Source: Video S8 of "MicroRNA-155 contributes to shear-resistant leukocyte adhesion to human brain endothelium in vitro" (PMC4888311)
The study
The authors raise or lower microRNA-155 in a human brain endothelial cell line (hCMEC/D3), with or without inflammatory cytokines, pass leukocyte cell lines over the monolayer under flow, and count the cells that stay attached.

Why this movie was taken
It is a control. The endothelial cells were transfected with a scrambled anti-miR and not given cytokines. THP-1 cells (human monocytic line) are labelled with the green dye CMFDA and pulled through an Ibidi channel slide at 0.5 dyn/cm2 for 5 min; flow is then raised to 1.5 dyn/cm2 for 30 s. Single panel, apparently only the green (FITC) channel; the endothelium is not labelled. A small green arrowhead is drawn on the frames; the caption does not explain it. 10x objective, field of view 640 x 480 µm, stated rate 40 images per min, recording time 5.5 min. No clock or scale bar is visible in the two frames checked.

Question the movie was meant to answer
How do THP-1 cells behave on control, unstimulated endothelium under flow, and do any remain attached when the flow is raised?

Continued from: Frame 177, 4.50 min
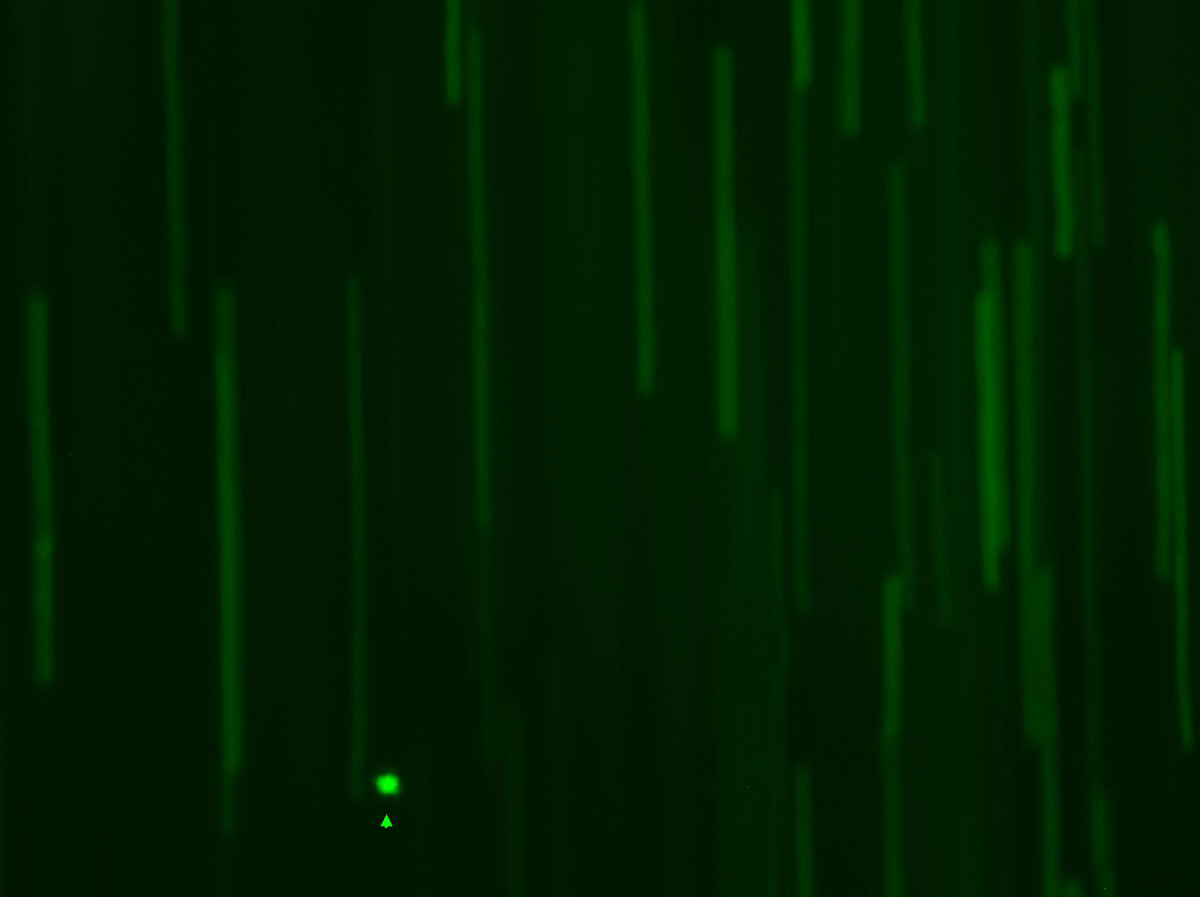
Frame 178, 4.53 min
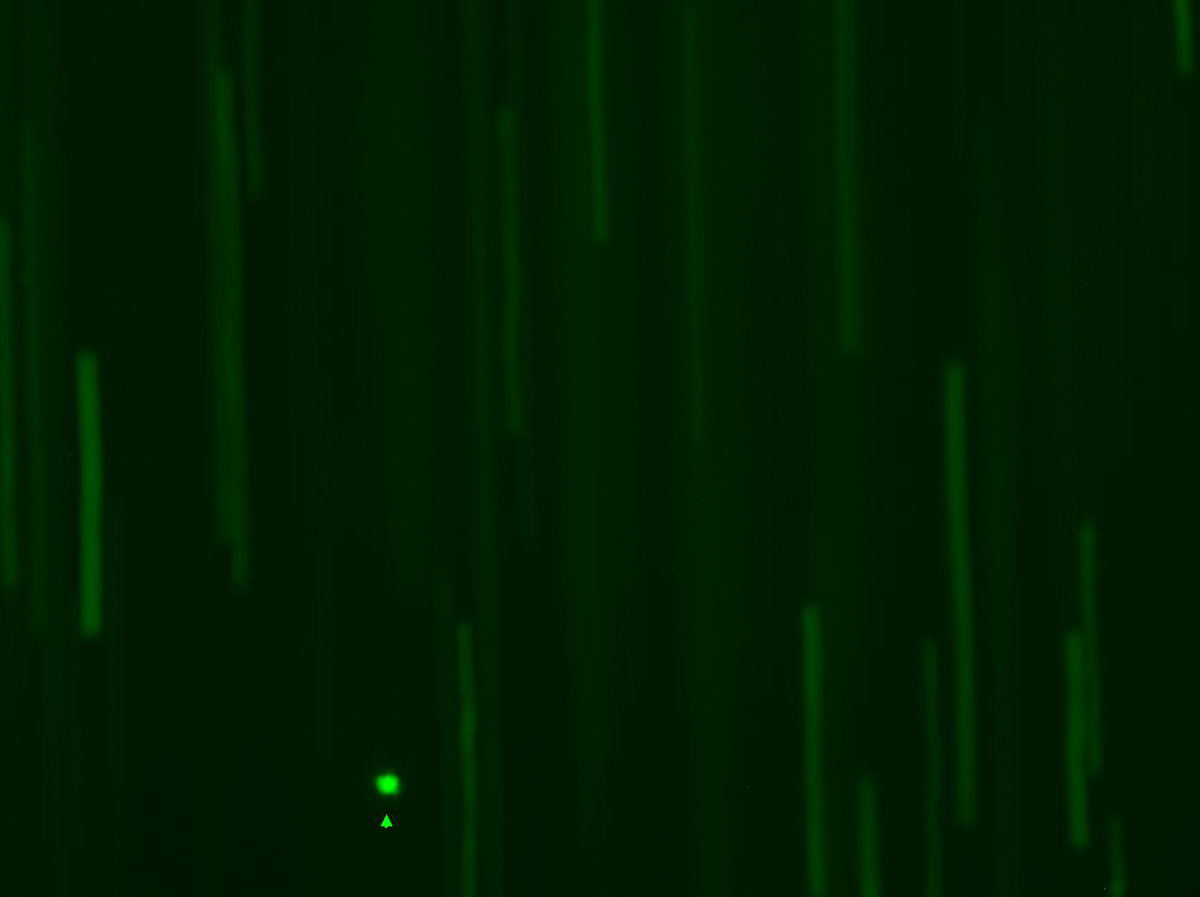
The endothelium has kept none of the roughly twenty THP-1 cells that passed close to it at 4.50 min. About 1.5-2 s later, no compact CMFDA-filled body remains along any of their paths, including those with brighter spots. If those spots were tethers, the bonds failed almost at once, as expected where ligands are too sparse for further bonds to form before the first ones break. Overlapping paths remain an equally good explanation.

About a dozen different cells now pass near the wall. Their complete streaks are mostly about 110-250 µm long, so they are still travelling at speeds that fit free drift at 0.5 dyn/cm2, with no sign of the higher flow. One passes about 40 µm from the anchored cell; its streak is slightly uneven, perhaps from a varying height above the monolayer, but shows no clear stop. The anchored cell is unchanged in position and outline, so firm adhesion still stands at one cell.

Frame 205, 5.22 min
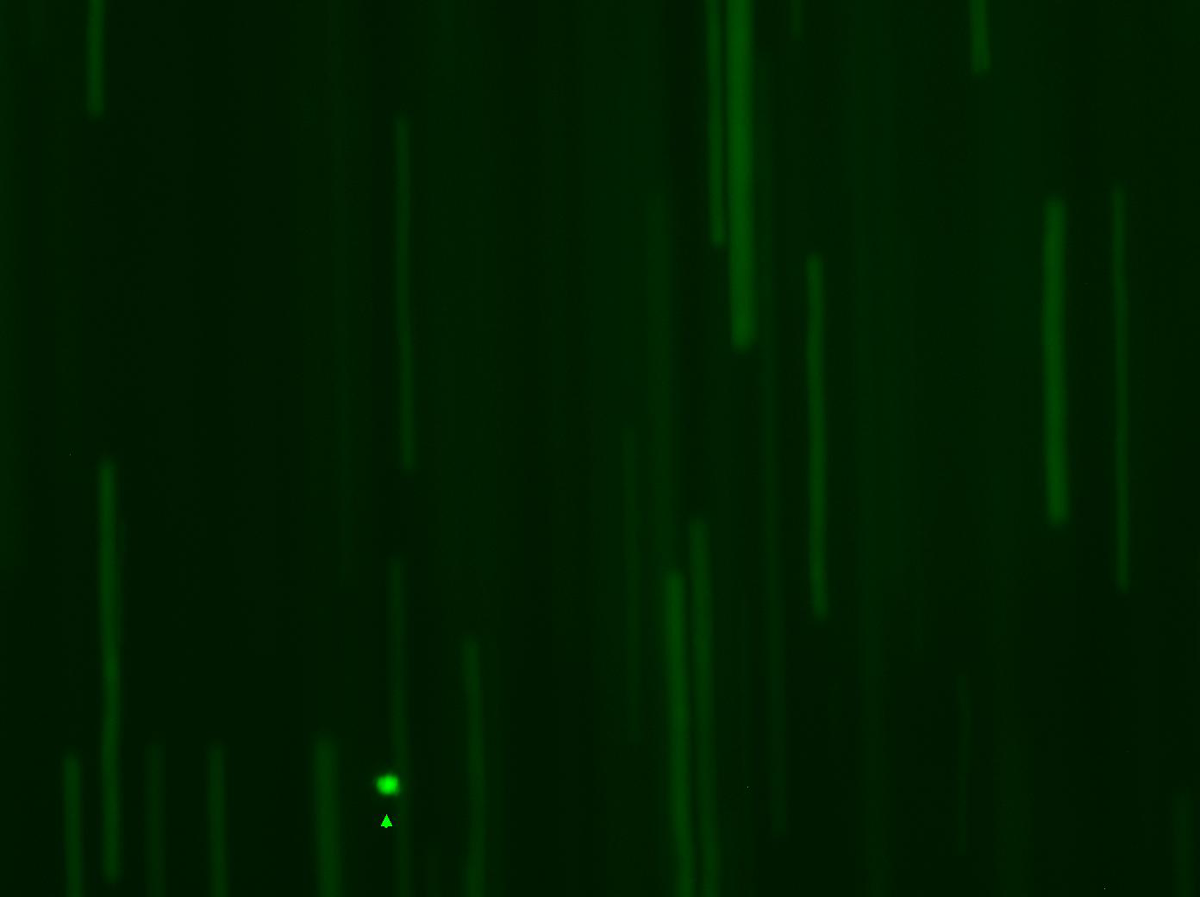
The unstimulated endothelium gains no new firmly attached THP-1 cell over these 40 s or so, and the one it holds stays anchored. That cell has now kept its place for about 2.5 min and is still compact, about 10 µm across. Its bonds are evidently lasting, probably integrin-supported, but it shows no sign of the spreading or crawling that often follows arrest.

It again detains a passer-by: at 4.89 min a larger cell, about 15 µm across, rests against its downstream side, stays through 4.91 min and is gone by 4.94 min. Repeated stops in its lee suggest that shelter from the flow helps them, but they fail within seconds.

At 5.07-5.09 min cells across the field leave stepwise, beaded trails together, so the pump is faltering, close to the nominal time for the rise in flow. One rounded cell stands still at 5.09 min while others advance in steps, probably on a brief tether, and is gone by 5.12 min. The rise to 1.5 dyn/cm2 is not evident afterwards: complete streaks at 5.22 min are mostly about 100-225 µm long, within the earlier range, whereas threefold faster flow should stretch most across the field. The anchored cell's resistance to higher shear therefore remains untested.

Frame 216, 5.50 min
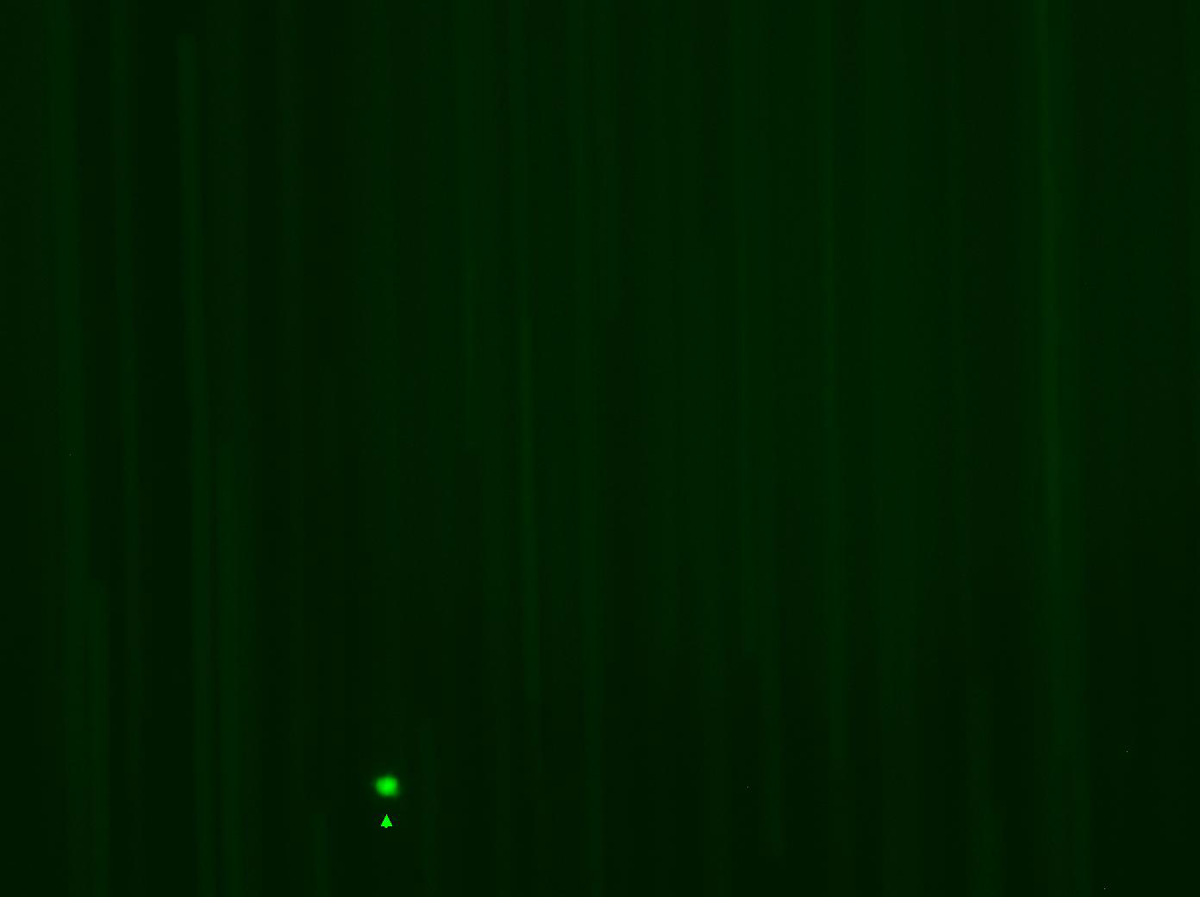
The anchored THP-1 cell is probably now meeting the higher shear, and its bonds hold. At 5.50 min the near-wall streaks of about 100-250 µm have given way to faint ones, the clearest roughly 450 µm long or more, implying at least 300 µm/s, as expected if flow has tripled. Streaks were still of the earlier kind at 5.47 min, so the rise is later than nominal and only this one image shows it. Two companion movies also end in one image with fainter, longer streaks. The cell stays compact and within about 1 µm of its place, some 2.8 min after arrest, consistent with multi-bond, integrin-supported adhesion. Endurance under faster flow is not shown.

Before that, flow faltered again, at 5.30 min and at 5.40-5.42 min. Cells across the field, including defocused ones overhead, left trails ending in bright spots, beaded trails or rounded images together, so the pump, not bonding, slowed them. This confirms that cells ride high in the channel, and warns that earlier bright spots need not be tethers. None of the slowed cells remained at 5.45 min. A lone cell pausing at 5.32 min, while others streaked past, was more likely tethered, but had gone 1.5 s later.

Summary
Human brain endothelial cells form the floor of a flow channel. A passing THP-1 monocyte stays only if its receptors bind endothelial ligands faster than shear breaks the bonds. At first few cells pass (from 0.23 min), and the diffuse CMFDA signal that appears at 1.25 min and strengthens by 1.53 min is probably cells riding high. From about 2.3 min, many more travel near the endothelium, probably because slower, settling cells arrive later.

One THP-1 cell arrests between 2.66 and 2.69 min and stays, compact and 10-12 µm across, to the end. Other contacts fail within seconds: beside it at 3.12-3.15, 3.33-3.5, 4.40 and 4.89-4.91 min, and elsewhere at 3.30 min. One cell rolls about 120 µm from 3.56 min and tears loose at 3.66 min. About twenty near-wall cells at 4.50 min leave no new adherent cell. Flow falters at 5.07-5.09, 5.30 and 5.40-5.42 min, and at 5.50 min longer, fainter streaks indicate faster flow, with the anchored cell still attached. Sparse ligands, supporting tethers and rolling but rarely firm arrest, are the likely explanation; other human brain endothelial models carry very little VCAM-1 (PMC10204262). The movie shows no molecules.

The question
The movie answers partly. On control, unstimulated endothelium, nearly all THP-1 cells pass without stopping (3.10, 4.43 and 4.50 min), a few pause or roll for seconds, and one adheres firmly from 2.69 min. That cell is still attached at 5.50 min, when streaks of about 450 µm or more suggest that flow has risen.

Low adhesion in this field is clear. Resistance to 1.5 dyn/cm2 is less so: faster flow is inferred from streaks and appears only in the last image, not over 30 s. One adherent cell in one field gives no reliable rate. A companion field with anti-miR-155 and no cytokines ends with two attached cells, and one with scrambled anti-miR plus cytokines with about fourteen. This fits cytokines raising adhesion, but single fields cannot measure that effect or one of microRNA-155.

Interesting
1. Brief contacts recur beside the anchored cell (3.12, 3.33, 4.40 and 4.89 min), and the cells rest on or swing to its downstream side. Shelter from the flow could explain this, as seen with tumour cells behind adherent neutrophils (PMC3281875), or a sticky patch could. L-selectin is unlikely, because THP-1 cells have been reported to lack it (PMC6774396). Contact is fairly certain, its cause is not. Mapping contacts around many anchored cells and around inert beads of the same size would separate these.

2. The anchored cell neither spreads nor crawls visibly for about 2.8 min, apart from a sideways shift of about 2.5 µm soon after arrival. Its integrins may hold it without the activation needed for crawling, or it may be stuck to exposed substrate. The lack of visible spreading is clear, though 10x could miss fine protrusions. Junction staining, integrin blockade and added chemokine would test this.

3. Cells slowed by the faltering flow at 5.09, 5.30 and 5.40 min do not stay. Brief slowing therefore did not produce lasting arrest, suggesting that ligands or integrin activation are limiting. Confidence is low, as the slowing was short and many cells rode high. Controlled flow pauses of different lengths, with and without cytokines, would test it.

